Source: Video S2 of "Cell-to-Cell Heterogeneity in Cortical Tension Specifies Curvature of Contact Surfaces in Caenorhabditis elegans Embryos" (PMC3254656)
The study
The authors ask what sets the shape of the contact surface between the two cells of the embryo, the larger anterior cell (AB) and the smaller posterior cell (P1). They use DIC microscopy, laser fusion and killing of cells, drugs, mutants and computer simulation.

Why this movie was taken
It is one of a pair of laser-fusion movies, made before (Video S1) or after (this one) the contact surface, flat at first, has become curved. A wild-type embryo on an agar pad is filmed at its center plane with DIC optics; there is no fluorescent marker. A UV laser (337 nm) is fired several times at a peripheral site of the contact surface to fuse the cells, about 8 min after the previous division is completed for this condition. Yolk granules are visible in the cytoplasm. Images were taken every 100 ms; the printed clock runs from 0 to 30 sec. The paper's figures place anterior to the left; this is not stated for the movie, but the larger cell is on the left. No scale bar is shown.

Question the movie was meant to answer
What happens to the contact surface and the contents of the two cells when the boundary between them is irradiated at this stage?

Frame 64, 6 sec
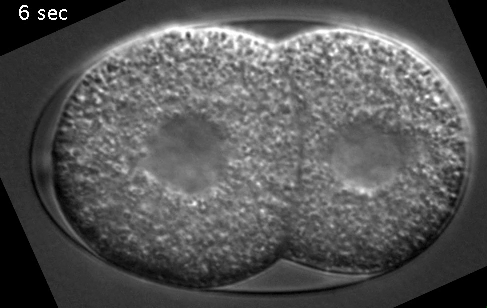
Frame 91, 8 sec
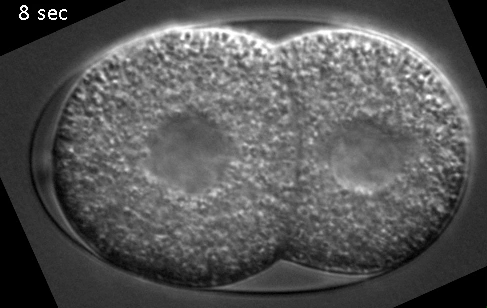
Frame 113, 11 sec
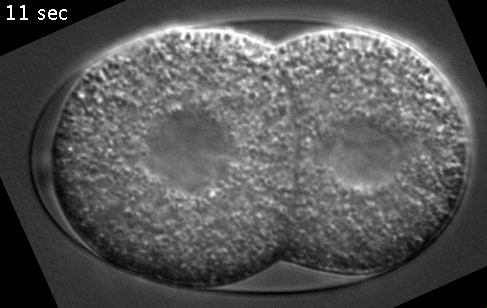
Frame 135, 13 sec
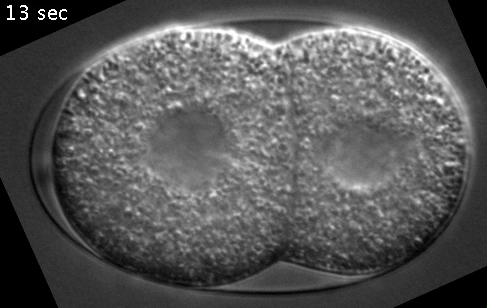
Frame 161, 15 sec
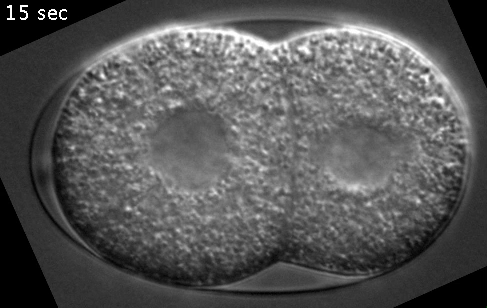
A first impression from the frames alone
The contact may sweep out more volume than the visible jet can carry. Granules show a stream 2.5-4 µm wide with a core speed of about 1-2 µm/s, while the middle of the contact retreats about 2 µm and the clefts up to 1 µm (scaled to an assumed 50 µm eggshell). Inference: a round hole of that width passes very roughly 5-10 µm³/s, or up to twice that if the flow is plug-like. A contact about 25 µm across moving about 1.5 µm on average in 26 s needs about 25 µm³/s. The apparent shortfall of roughly two- to fourfold suggests either a slit extending out of the plane along the contact rim, or a contact that moves partly for another reason, such as cortical contraction, change of cell shape out of plane, or normal development. The reading of the movie as pure pressure release depends on which holds. The estimate is crude.

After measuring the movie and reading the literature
Jet and boundary movement: shortfall within measurement error
In one worm embryo whose two cells were joined by a laser, the boundary between them slid back by about 2 µm; a round hole would pass only about 40% of the volume it swept, but that gap is no larger than the error of measuring a single plane, so no second cause of movement is shown.

The first reader asked whether the jet from AB into P1, started by the laser, is large enough to account for how far the contact retreats. Three things limit any answer. The depth of the hole cannot be seen in one plane, there is no mock-irradiated movie, and retreat is established in one embryo only. I rebuilt the budget with the scale from Figure 2A.

The ingredients are real. The jet appears at about frame 42, peaks near 2 µm/s, slows to about 1 µm/s and widens from about 2 to 5 µm; a synthetic jet is recovered correctly. The contact is still beforehand, then moves about 2.1 µm toward AB at its middle, in 6 of 6 bands, starting on the hole side (frame 42) and reaching the far side by frame 66. The left eggshell moves less than 0.1 px. Near both clefts AB's outline recedes and P1's swells.

Treated as a disc, the contact sweeps 26-32 µm³/s. A round jet carries about 12, or 18 as plug flow: a shortfall of 1.7- to 2.4-fold, the lower end of the reader's range.

This does not show a second cause of movement. A flux estimate away from the throat gives about 25 µm³/s on the AB side and 15 on the P1 side. Both describe one hole, so their disagreement is an error about as large as the shortfall. The AB side suits an opening about twice as deep as wide and nearly closes the budget; the P1 side suits a round one and does not. An effective depth of about 8 µm would close it. A beam grazing the contact rim could cut such a notch, but that is inference.

Several results do not support passive transfer. Contact speed does not follow jet flux over nine windows, with either tracking method. Video S1 does not confirm proportional movement: its jet is weaker, but its contact shift was about 0.2 µm in one analysis and near zero in another. The timing ties the movement to the laser, but cannot separate pressure release from a contraction set off by the same pulse. Normal development could add up to about 1 µm at its steepest, but nothing moves in the 4 s before the jet.

The source passages and figures read report flow speed (n=10 per stage), not contact retreat or volume balance; the earlier fusion study it cites was not read. Verdict: the shortfall is most likely a product of the round-hole assumption and single-plane measurement (about 60%), with an active contribution left open.

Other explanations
(1) Swept volume overestimated, roundish hole: about 17%. For: P1-side arcs give 15-16 µm³/s; symmetry is assumed. Against: top- and bottom-half profiles both give large volumes (851, 716). Can act together with the elongated hole.
(2) Active contraction or laser damage response adds to the shift: about 18%. For: contact speed stays at 0.06-0.09 µm/s while jet flux changes nearly twofold; S1 does not show a proportional shift. Against: no direct evidence of contraction; the flux estimates disagree by as much as the shortfall.
(3) Normal development as main cause: about 3%. Fig 1B falls at its steepest by about 1 µm in 26 s (by eye), so it may contribute. Against: no movement in the 4 s before the jet; clefts move too.
(4) Drift or focus change: about 2%. Left shell moves at most 0.06 px against 17 px; focus was not tested separately.

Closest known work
PMC3254656 (source, opened): nearest. Same flow and direction; reports granule speed only. What is left beyond it is the contact retreat in Video S2 and a rough volume balance, neither seen in the passages and figures read.
PMC12236823 (opened, selected passages): AFM gives lower P1 than AB cortical tension, which fits a pressure difference; no cell fusion or flow balance seen.
PMC3515590 (opened, selected passages): laser fusion of mouse oocytes and blastomeres within 60-90 min; no jet or flux.
PMC5612239, PMC4723337 (search results only): EFF-1-type fusion in C. elegans, abstracts about regulation.
The source's ref 9 (earlier laser fusion with AB-to-P1 flow) was not identified or read. My searches found no volume balance.

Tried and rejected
Withdrawn: my earlier claim that contact shift and jet both fall 6- to 8-fold in S1, and the effective depth of 7-9 µm for S1; finer tracking did not reproduce the S1 shift. Contact speed against jet flux: no significant relation in two tracking methods. The first dark-line tracker drifted and was replaced by a dynamic-programming trace and strip correlation. S1 edge tracking jumped between edges. The hinge-fit onset at frame 60 averages bands that start at frames 42-66. Unstable shell patches were not used.

